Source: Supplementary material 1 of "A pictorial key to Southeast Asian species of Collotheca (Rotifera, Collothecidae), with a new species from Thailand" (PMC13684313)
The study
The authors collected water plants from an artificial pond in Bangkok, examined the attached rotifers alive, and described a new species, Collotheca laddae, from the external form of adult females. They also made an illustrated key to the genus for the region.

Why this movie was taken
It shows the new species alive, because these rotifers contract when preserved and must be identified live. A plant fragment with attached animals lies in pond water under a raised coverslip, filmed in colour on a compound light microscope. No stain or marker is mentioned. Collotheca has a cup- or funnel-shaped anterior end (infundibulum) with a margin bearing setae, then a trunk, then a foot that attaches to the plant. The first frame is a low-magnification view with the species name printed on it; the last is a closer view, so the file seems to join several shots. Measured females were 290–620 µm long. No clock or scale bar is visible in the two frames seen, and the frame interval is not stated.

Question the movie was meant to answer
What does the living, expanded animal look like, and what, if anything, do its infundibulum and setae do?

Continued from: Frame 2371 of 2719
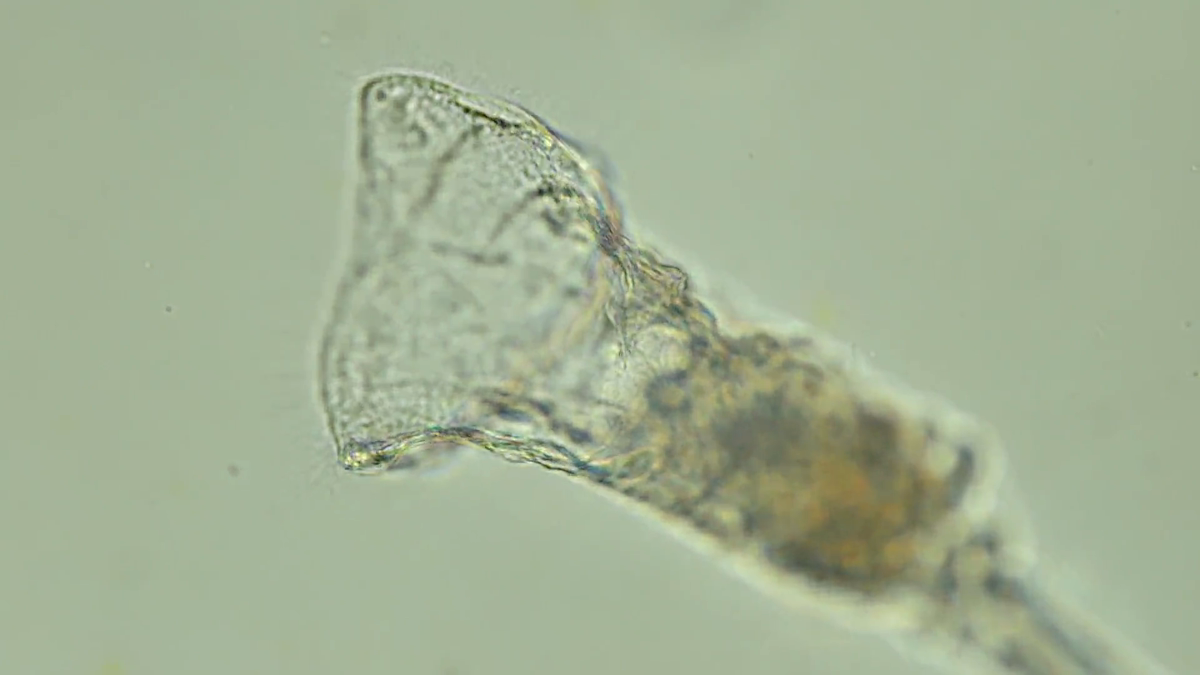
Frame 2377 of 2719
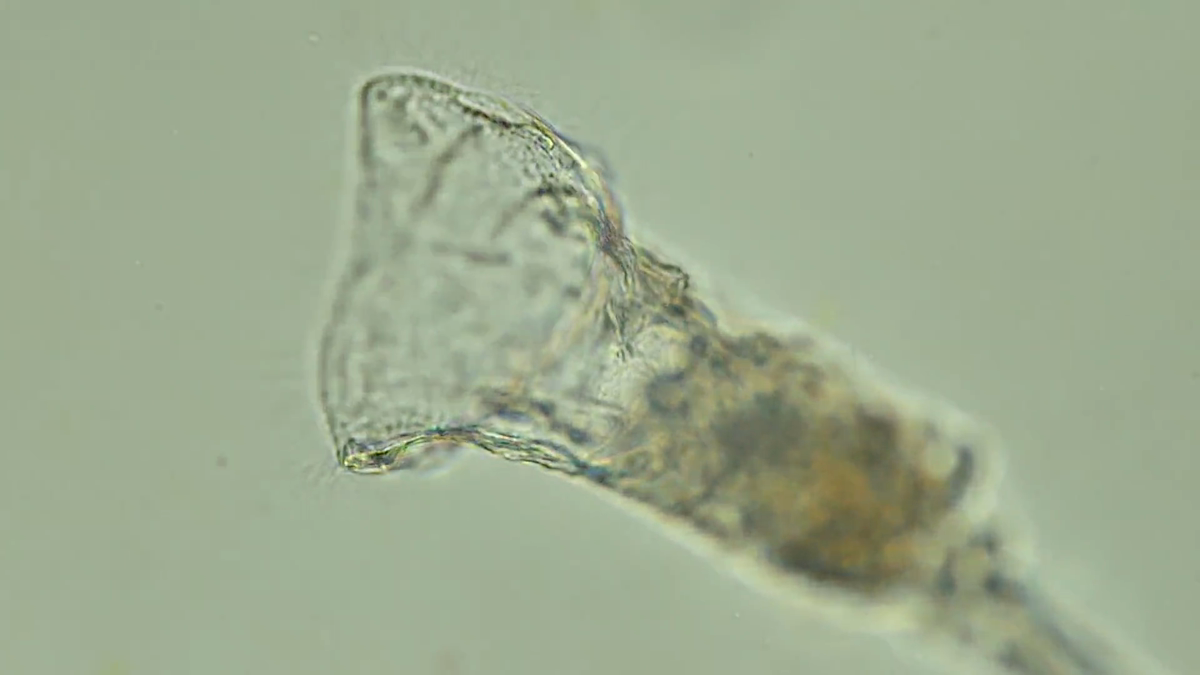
The rotifer keeps its trap open and does nothing visible over these six frames: rim, neck and trunk hold their outline, no prey enters, and the dark foregut patch stays put. The focus continues toward mid-body, where the dorsal side of the funnel and the side opposite it are seen nearly edge-on. The wall opposite the dorsal lobe resolves into several wavy, roughly parallel lines running from its corner to the neck, either slack lengthwise muscle fibres that could pull the rim inward or folds of loose integument; without a contraction, these cannot be separated.

The fine dots fade further from the lateral wall but stay crisp along the dorsal flank, as expected if the texture belongs to a thin wall that curves around the funnel. The kinked strands remain in place. Faint hairs show outside the dorsal lobe and at the opposite corner, so setae probably fringe both; six frames are too few to judge their movement. A speck ahead of the mouth moves slightly farther away, continuing the outward current.

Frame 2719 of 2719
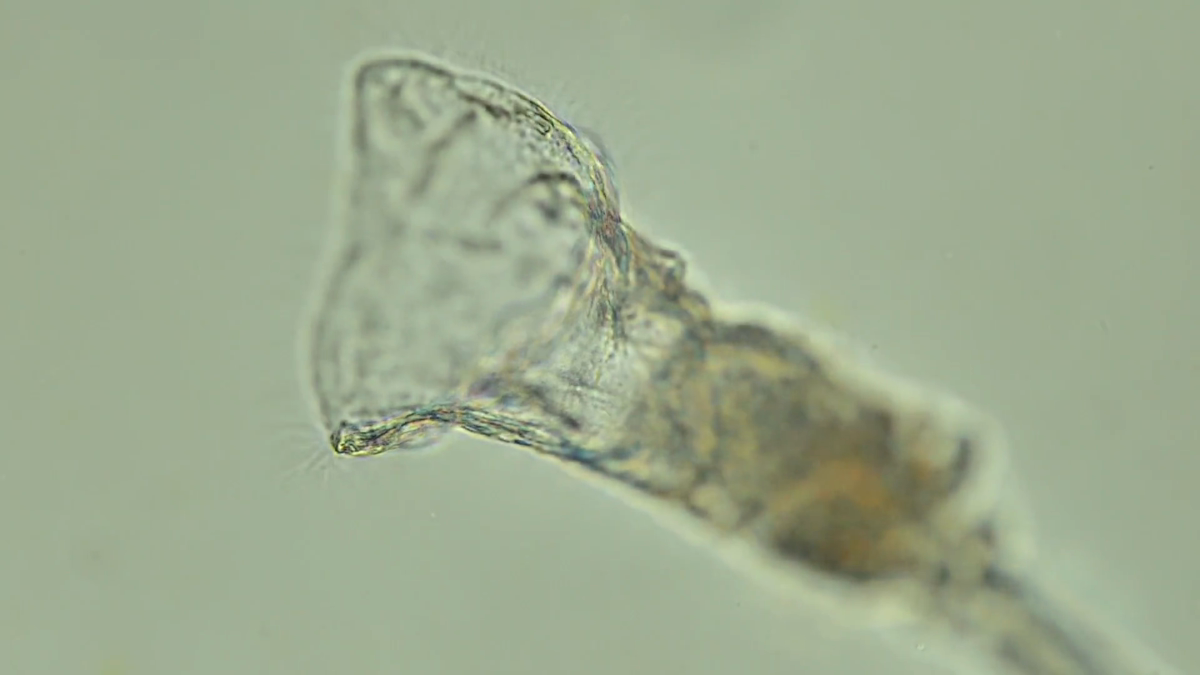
The rotifer keeps its trap set to the end of the movie, with a current streaming around it: specks beside the funnel move toward the rim, curve round the corner opposite the dorsal lobe and travel away ahead of the mouth. The trails bend around the animal, so the flow is probably its own, driven by setae on the rim, although cilia inside the funnel could contribute. No speck is seen going into the funnel, and it neither closes nor captures anything.

As the focus travels to another wall of the funnel and back, the authors place the ventral lobe on the deeply curved margin that sharpens at that depth, as a low, wavy bulge. This margin meets the rest of the rim at the corner opposite the dorsal lobe. It is a band of several wavy, parallel lines, which may be fibres or a pliable folded edge that would let the rim fold inward. Setae project from the dorsal flank and fan from the corner, but no stroke can be followed.

The foregut's dark patch looks more diffuse at the end, but a slightly different focus could explain that. The movie thus documents the living trap's posture, fringe and current, with its closing action untested.

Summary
*Collotheca laddae* lives as an anchored trap. Its foot fixes it to the plant, and its thin-walled, lobed infundibulum opens into the water; in related species, prey that enters is shut in by contraction of the infundibulum and swallowed whole (PMC3713350). No timing is given, so I use frame numbers. In frames 1–253 the rotifer extended its foot by roughly 15%, narrowed its funnel rim and filled out its neck, probably by moving body fluid; this was its only clear change of posture. The later close shots, possibly of more than one individual, show an open funnel with no closure, capture or full contraction. Its fringe was active: rim setae shifted between images, and specks streamed in from the flanks and away ahead of the mouth. Most other apparent changes come from refocusing or cuts.

The foregut was active too, probably mixing food already swallowed. A dark item crossed the trunk (631–973), moved back (973–1081) and later changed shape (1531–1873), without visibly entering the brown mass, probably the stomach. Focusing separated the dorsal, ventral and lateral lobes, a finely dotted wall, and strands that are probably muscle or folds.

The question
The movie answers this partly. It shows the expanded form well: slender foot and whole posture (frame 1), ventral lobe (973), dorsal lobe (1345), lateral lobe (1519), scalloped margin with dotted wall (1987), and setae fanning from a corner of the rim (2719).

For the setae, it supports the authors' caption of beating: on the ventral lobe (631–973) and lateral rim (2263–2371) they changed position between images while the wall behind them held still. I sampled every fifth frame, too coarse for a stroke or rate. The fan at one corner stayed much steadier. Water circulated around the funnel, moving away from the mouth ahead of it whichever way the animal faced, so the setae probably drive a current. The infundibulum only stayed open, apart from the early narrowing of its rim, which could be partial closing or turning. Trapping itself is not shown.

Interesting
First, the animal appears to make its own current, yet specks ahead of the mouth move away from it. The setae may draw water along the flanks and over the rim; in other *Collotheca*, such a current is said to help guide prey (PMC3713350). I am fairly confident that the flow is the animal's, because trails bend around the funnel and a distant speck hardly moved, but less sure that setae rather than cilia inside the funnel drive it, or that it serves feeding. High-speed filming with tracer beads, with open and contracted animals, would test it.

Second, the foregut item moves back and forth without visible passage into the stomach. This could be mixing, or holding food while the jaws work. I am fairly confident that it moves, less so about the cause, since the trunk might roll slightly. Continuous filming at fixed focus after feeding labelled algae would test it.

Third, the funnel wall carries fine dots, in rows beside the margin (1531, 1987), recurring across several shots. They may stiffen a thin wall while letting it fold, or mark fibres or ciliary bases. I am fairly sure the pattern is built in, but unsure what it is. Electron microscopy, with phalloidin for muscle and tubulin antibodies for cilia, would separate these.

